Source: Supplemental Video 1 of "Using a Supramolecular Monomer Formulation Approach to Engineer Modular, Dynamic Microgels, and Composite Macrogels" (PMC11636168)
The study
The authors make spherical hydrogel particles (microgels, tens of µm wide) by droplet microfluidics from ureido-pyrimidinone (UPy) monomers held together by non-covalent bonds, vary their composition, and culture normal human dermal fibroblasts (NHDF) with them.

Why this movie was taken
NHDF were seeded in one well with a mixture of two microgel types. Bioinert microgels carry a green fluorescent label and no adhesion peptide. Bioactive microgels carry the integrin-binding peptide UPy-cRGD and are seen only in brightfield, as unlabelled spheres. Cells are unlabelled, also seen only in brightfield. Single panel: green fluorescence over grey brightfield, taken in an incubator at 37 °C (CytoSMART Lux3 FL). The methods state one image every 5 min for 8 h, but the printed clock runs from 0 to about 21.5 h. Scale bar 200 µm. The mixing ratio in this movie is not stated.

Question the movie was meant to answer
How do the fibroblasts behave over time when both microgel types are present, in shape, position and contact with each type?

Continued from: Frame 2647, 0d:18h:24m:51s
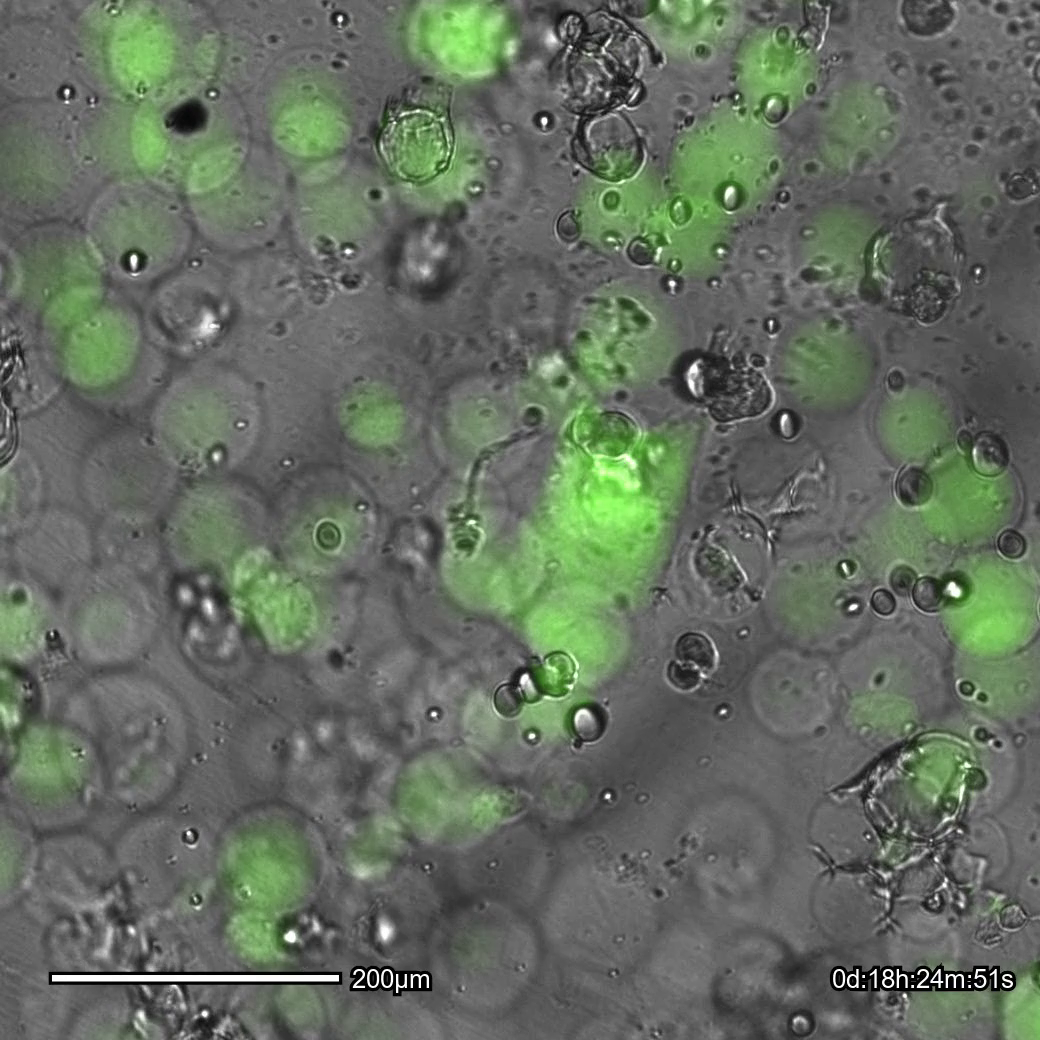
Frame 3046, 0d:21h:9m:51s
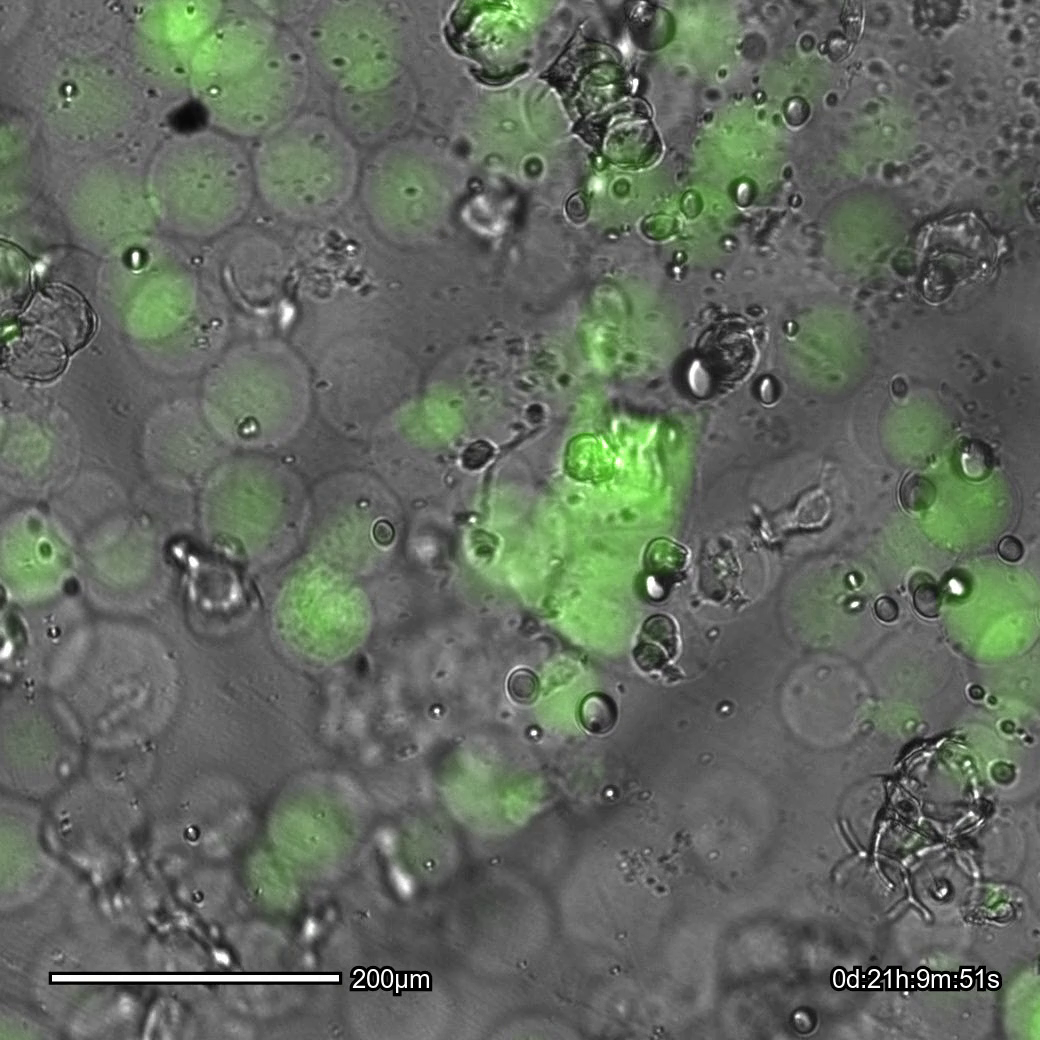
Fibroblasts keep their hold on the presumed cRGD spheres but continually redistribute it, some extending while others contract. At lower right, the pointed web becomes crossing strands over the large sphere by about 20h15, as actomyosin tension between shared adhesions would produce; the assembly does not come apart. At left, a compact cell opens by 19h14 into a crescent that persists along its unlabelled sphere. Right of the jagged gel, by contrast, thin arms and an arc draw back into lobed or granular bodies, and the upper-right coat crumples, probably through retraction, though sphere rotation could contribute.

The upper-left coated sphere travels about 90 µm and ends near the top assembly, still coated. Coated spheres enter together from the left margin, so their attachments survive transport.

On inert gel, compact cells climb about 100 µm along the jagged piece, mostly between 18h49 and 19h44, without spreading. Their movement again suggests rolling or flow: contact alone still has not produced grip.

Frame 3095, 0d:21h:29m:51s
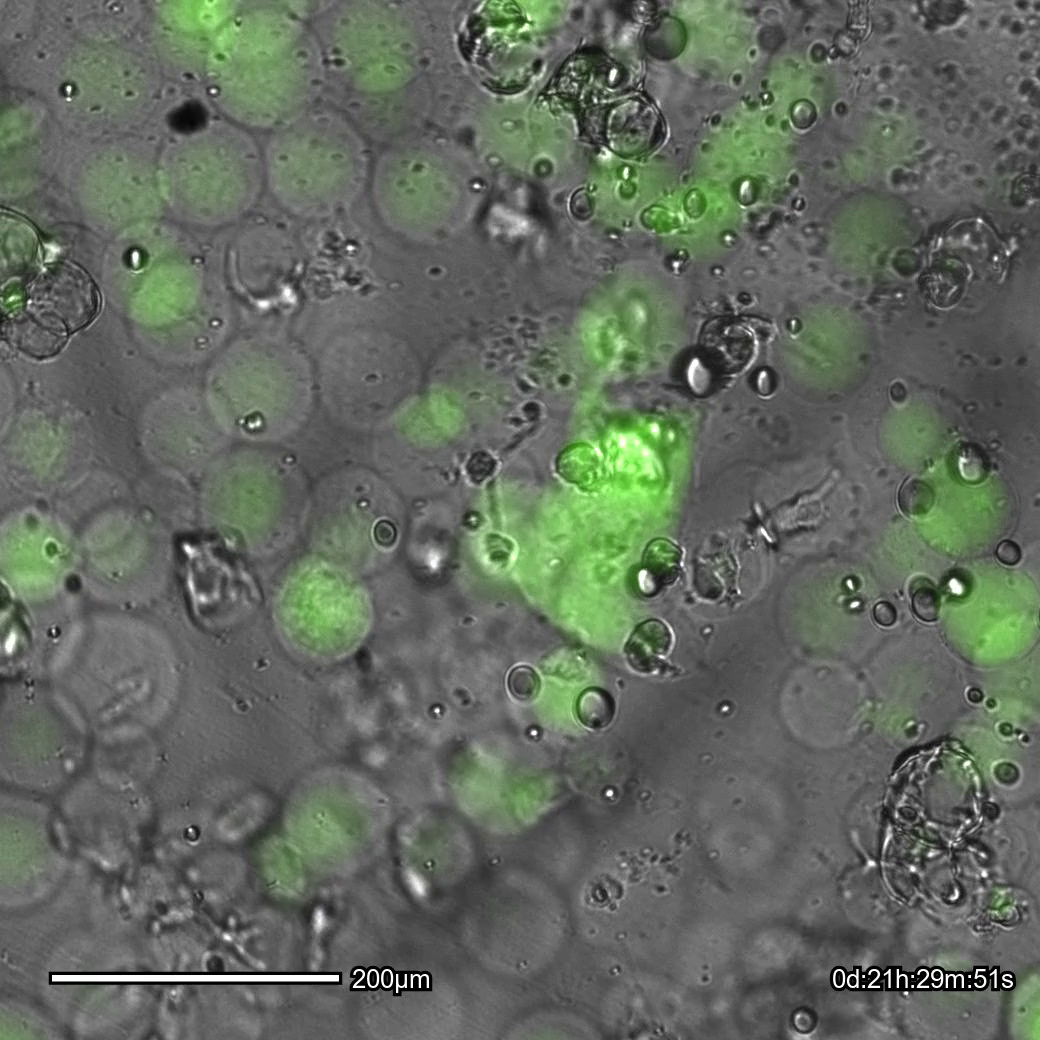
Fibroblasts end the movie still holding presumed cRGD spheres and still reshaping that grip within minutes. At lower right, mostly after 21h19, the crossing strands give way to arcs hugging the large sphere and one below it, while several outward prongs shorten or disappear. Actomyosin tension drawing unsupported processes onto the gel could produce this, though sphere rotation may contribute. Right of the jagged gel, a rounded lobe opens into a broad, ridged fan with a pointed tip, so the retraction noted earlier was reversible. The crumpled upper-right coat likewise reopens into a thin arc beside a compact lump.

On the jagged inert gel, cells remain compact; the pair at its lower edge draws together with a short tail. One bright cell follows a faintly labelled microgel's lower margin, but an overlapping unlabelled sphere could be its support.

Across the movie, sustained wrapping and bridging track the unlabelled spheres, consistent with integrin–cRGD adhesion; flow explains much of the long-distance transport.

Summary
Dermal fibroblasts need integrin anchorage before actin can spread them and actomyosin can generate traction. In this mixture, that response largely tracks the unlabelled, presumed cRGD spheres. At 0 h most cells are compact and resting among both gel types; within the first 20 min, several round cells slide off or across inert gel, too fast for crawling. By 1h19 cells bend around unlabelled spheres, and by 3h04 they nearly ring some and form three-armed bridges between others. Wrapping extends through 6h54. Two cells on unlabelled spheres also appear to divide, rounding up and splitting in two by 4h59 and 7h19, after which both halves flatten again.

From about 7h to 9h14, coated spheres at lower right come together into one clump, probably through traction across shared contacts, perhaps helped by flow. From 9h to 21h29, coats repeatedly spread, gather and reopen, while many stay attached as spheres travel up to about 140 µm, probably carried by flow. Cells on the jagged inert gel mostly stay compact, hopping or clumping, but one stretches into a spindle about 55 µm long from about 6h to 9h10 before rounding again. Grip is therefore sustained on presumed cRGD gel, but continually reorganised.

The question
The movie answers it partly. Fibroblasts spread, wrap and bridge unlabelled spheres, but mostly stay rounded and mobile on inert microgels. The 3h04 and 6h54 frames show this contrast best: rings and bridges at the upper right and lower right, against mostly compact cells on labelled gel. The 12h49 and 21h29 frames show coated spheres held in assemblies. The same ligand dependence is reported for other cells in UPy gels: without cRGD or collagen, keratocytes stay round and clump (PMC11468521).

Uncertainty remains because cRGD spheres are identified only by lacking label, and the labelled gel fades: strongly fluorescent area falls from about 23% to 2% of the field, so late identifications are less safe. The view is a projection, and flow moves both cells and gels. The spindle on the jagged gel is an exception unless neighbouring cRGD gel anchored it. There is no adhesion marker or single-type control, so integrin–cRGD binding is inferred.

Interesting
1. Labelled microgels dim by 12h49 and 21h29, and many show a fluorescent centre inside a wider, faint outline. Non-covalently held labelled monomer could be leaving or exchanging, and cRGD might do likewise, but bleaching and defocus are equally possible. Confidence is low. Test cell-free mixtures with differently labelled cRGD and inert gels by confocal imaging, with unilluminated controls.

2. Some coat retractions look like mitotic rounding. Adherent cells dismantle adhesions and round up before dividing (PMC6122981), so the two divisions suggest that cRGD gel supports the cell cycle as well as grip; no comparable rounding and splitting was found on inert gel, where few cells could be followed. Other retractions and reopenings may instead reflect yielding ligand attachments. Confidence is moderate for division, low for yielding ligands. Test with a chromatin marker and paxillin, comparing covalently fixed cRGD.

3. Coated spheres cluster at lower right and stay joined, suggesting that fibroblasts can assemble gel into tissue-like units. Confidence is moderate for cell bridging, low for traction as the driver, because inert spheres also move. Test with blebbistatin and cell-free wells, tracking both sphere types.

